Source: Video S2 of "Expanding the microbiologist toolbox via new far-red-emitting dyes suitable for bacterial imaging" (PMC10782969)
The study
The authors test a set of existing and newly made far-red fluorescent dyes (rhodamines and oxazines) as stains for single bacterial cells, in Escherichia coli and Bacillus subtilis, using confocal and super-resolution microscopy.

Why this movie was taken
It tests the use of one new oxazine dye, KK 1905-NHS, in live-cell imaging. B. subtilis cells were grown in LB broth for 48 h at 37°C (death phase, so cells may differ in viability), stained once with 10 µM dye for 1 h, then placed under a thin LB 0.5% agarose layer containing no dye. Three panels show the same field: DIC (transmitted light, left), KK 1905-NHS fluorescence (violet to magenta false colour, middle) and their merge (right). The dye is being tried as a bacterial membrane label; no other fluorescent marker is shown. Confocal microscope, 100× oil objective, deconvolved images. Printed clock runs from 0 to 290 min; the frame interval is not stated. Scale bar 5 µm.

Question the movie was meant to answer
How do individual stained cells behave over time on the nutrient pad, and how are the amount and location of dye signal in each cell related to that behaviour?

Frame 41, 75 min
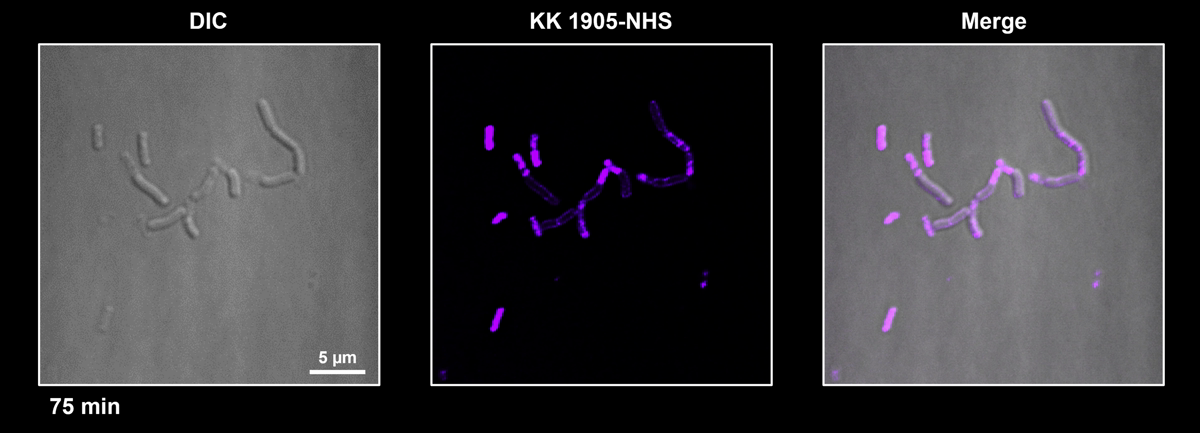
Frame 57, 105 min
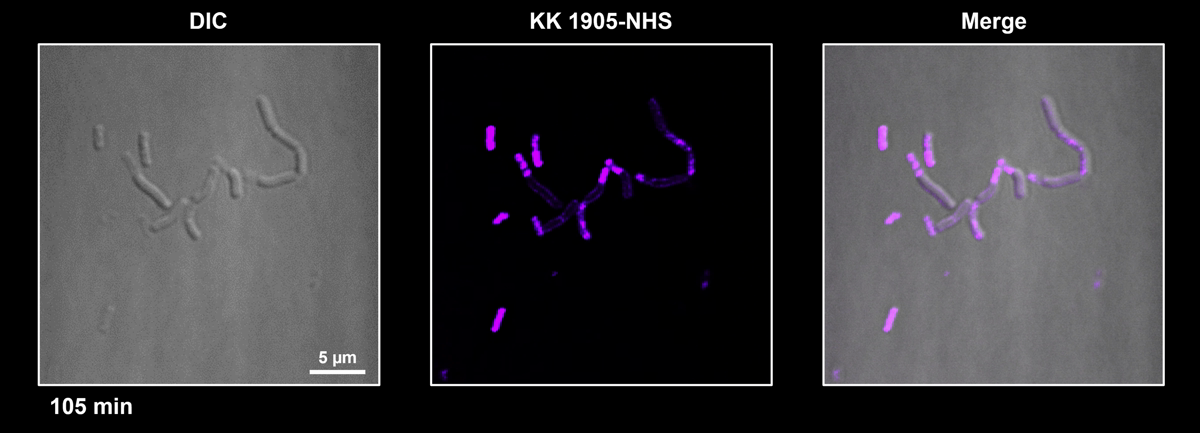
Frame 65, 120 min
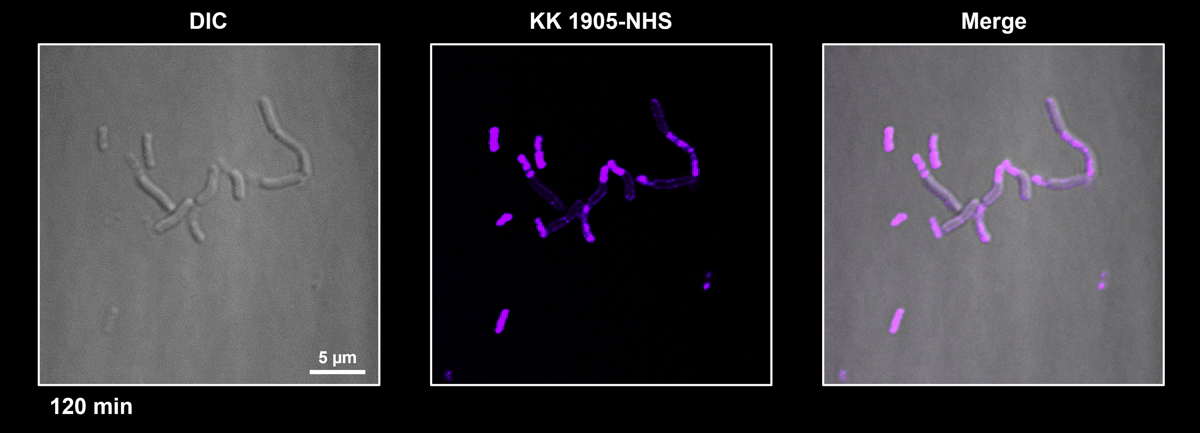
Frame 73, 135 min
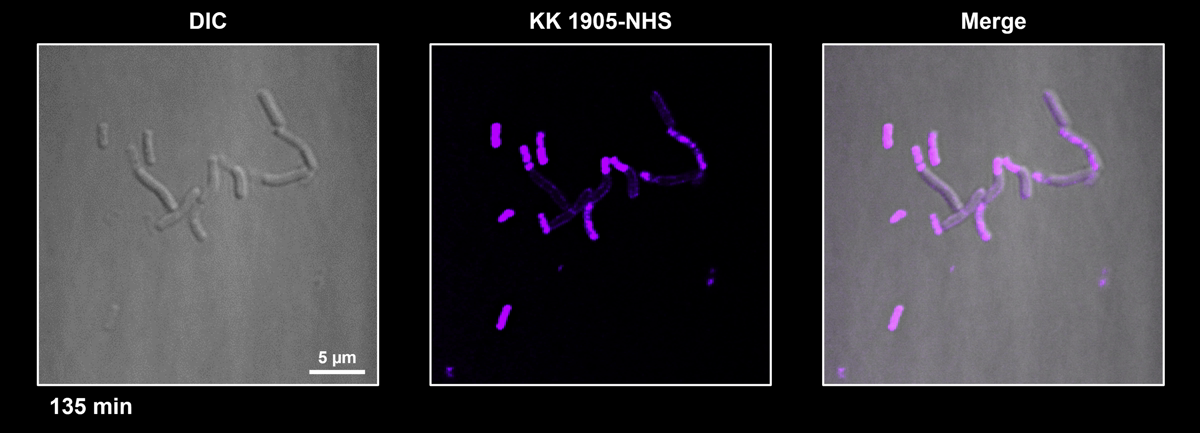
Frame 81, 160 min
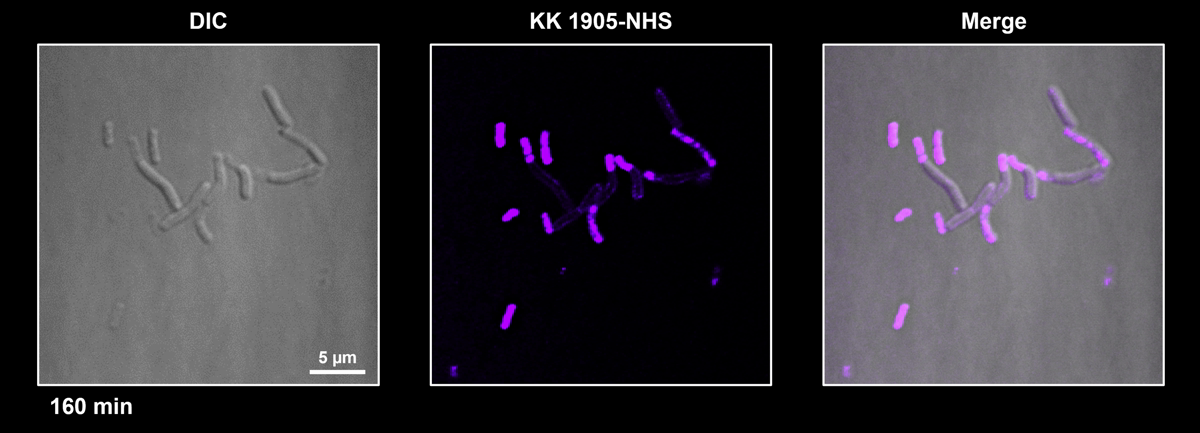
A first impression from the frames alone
Outlined cells switch to bright, spotted, inert cells late in lag, with no dye in the pad. Seen: two cells in different groups are thin outlines at 60 min and strongly spotted at 75 min; a third switched by 30 min. The state persists and none grows. The movie has an internal focus control: a tiny speck below the branched group is visible and the two isolated small bodies are dim at both 15 and 75 min, so the focal plane is probably similar, yet the two cells are spotted only at 75 min. Focus alone is therefore a poor explanation. Inference: these cells lose membrane integrity or potential just before neighbours start elongating (about 90-105 min), so refeeding itself may kill marginal cells. The signal source is unexplained: residual or released dye being captured, or dequenching of dye already in the cell.

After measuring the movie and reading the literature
Three bacteria switch to bright, spotted, non-growing
Three of about ten dimly outlined bacteria abruptly filled with bright spots of dye and then grew little or not at all while neighbours grew and faded; this looks like cell death during the movie, but no death marker was used and the cause was not tested.

The tests that would settle cause and mechanism (viability dye, raw z-stacks, buffer pad, unlit control) cannot be run here, and the one available comparison speaks against refeeding alone.

Old B. subtilis cells were stained once and put on fresh medium. Three of about ten outlined cells changed class mid-movie. Each printed time is one image held for eight frames. Between 60 and 75 min the upper bend cell and the lower arm went from dim to coarsely spotted, mean signal 82 to 165 and 54 to 147, while five of five outlined comparison cells fell in the same step. The bend's lower cell did so between 15 and 30 min (63 to 172). None reverted. In planes matched by a tiny speck, all three are dimmer at 15 min than at 75, 105 and 135 min, so focus is not the cause. The paired small bodies do not match between 15 and 75 min, so that part of the first reader's control fails.

The state is not wholly clean. The upper bend cell had a few spots from the start, and the arm lengthened slightly, mostly before switching. DIC relief dropped abruptly only in the arm's upper half, and a living grower also lost relief, so DIC supports death only weakly.

Membrane failure remains the best inference, about 70%: heat-killed cells are filled, and bright patchy cells are propidium-positive in Fig S1 whereas outlined ones are not. A depolarised, arrested cell with clustered membrane dye is the main rival.

The trigger is untested. Neighbours were already lengthening by 60 min, and another cell that had grown lysed at 205-225 min, so failures are scattered. In Video S1, on LB with a dead-cell dye, none of roughly 40 unstained cells visibly switched, while the same pixel test finds the Video S2 switches. Dye and field differ, so this disfavours refeeding without excluding it; reactive dye, light or lingering damage are at least as likely.

The dye source is also untested. Switched cells end above their own start (arm 112 to 269), but background rises, outlined cells brighten slightly late and an already-stained half-cell doubles, so display gain may contribute.

The paper says filled cells did not replicate and shows both end states statically, but not the conversion. Never-growing cells, arrested cells soaking up a cationic peptide and stepwise permeabilisation on pads are known. What is new is three cells seen crossing between known states, a modest warning that outline staining at time zero did not guarantee survival in this field.

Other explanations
1. Focus/drift, about 5%: contradicted for all three by comparing matched planes, though the exact time of the 30-min switch is less certain because the plane changed then.
2. Deconvolution or display scaling: cannot make two cells jump while 5 of 5 comparison cells fall in the same image; can inflate the later climb. About 5% as the whole explanation.
3. Living but depolarised or arrested cell with dye clustering in membrane domains, about 20%: fits foci, pre-existing spots in one cell, and retained DIC relief in most; permanent arrest is against it. Could be an early step of death.
4. Refeeding kills marginal cells (trigger), 20%: failures scattered (30, 75, 205-225 min) and 0 of about 40 on LB in Video S1.
5. Phototoxicity or toxicity of the reactive dye (trigger), 40%: only Video S2 cells carried the membrane-bound NHS dye; against it, growth curves with dye were normal, but in unilluminated bulk culture.
6. Sporulation: multiple foci over the whole cell, no refractile body seen; unlikely.

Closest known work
Nearest, opened: PMC10782969 (source): same two end states with static PI/SYTO 9 co-stain; does not describe one cell passing from one to the other. What is left as new is only the observed transition in three cells.
PMC8858994 (opened passages): E. coli from prolonged stationary phase on LB pads divides into immediate, delayed and never-growing cells; same fate heterogeneity, different organism, no dye switch in passages read.
PMC6298785 (opened passages): growth-arrested/dying E. coli absorb and retain dye-tagged cationic LL37 while others grow; same sink logic, but the peptide is the killer.
PMC11317493 (opened passages): depolarisation kills stationary B. subtilis via ROS; drug-induced.
PMC13628624 (opened passages): per-cell PI-entry onset on agarose pads under photosensitiser and light; same step-like kind of event, deliberate killing, other species.
PMC13729185 (opened passages): non-growing small cells at lag-to-log transition, later lysing, in B. subtilis ytr mutants.
Abstract only: PMC5343580 (membrane domains then autolysis), PMC8689514 (yeast shrinkage on death).

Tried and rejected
Whole-object new-spot test too strict, flagged one focus-driven small body; replaced by pixel test. Centre/edge ratio unreliable with hand midlines. Paired small bodies rejected as focus control. 'Just before elongation' rejected. DIC relief demoted to weak evidence because a grower also lost relief. No absolute dye budget: saturated, deconvolved single planes. Ten title/abstract searches found no description of this switch; absence there is not proof.

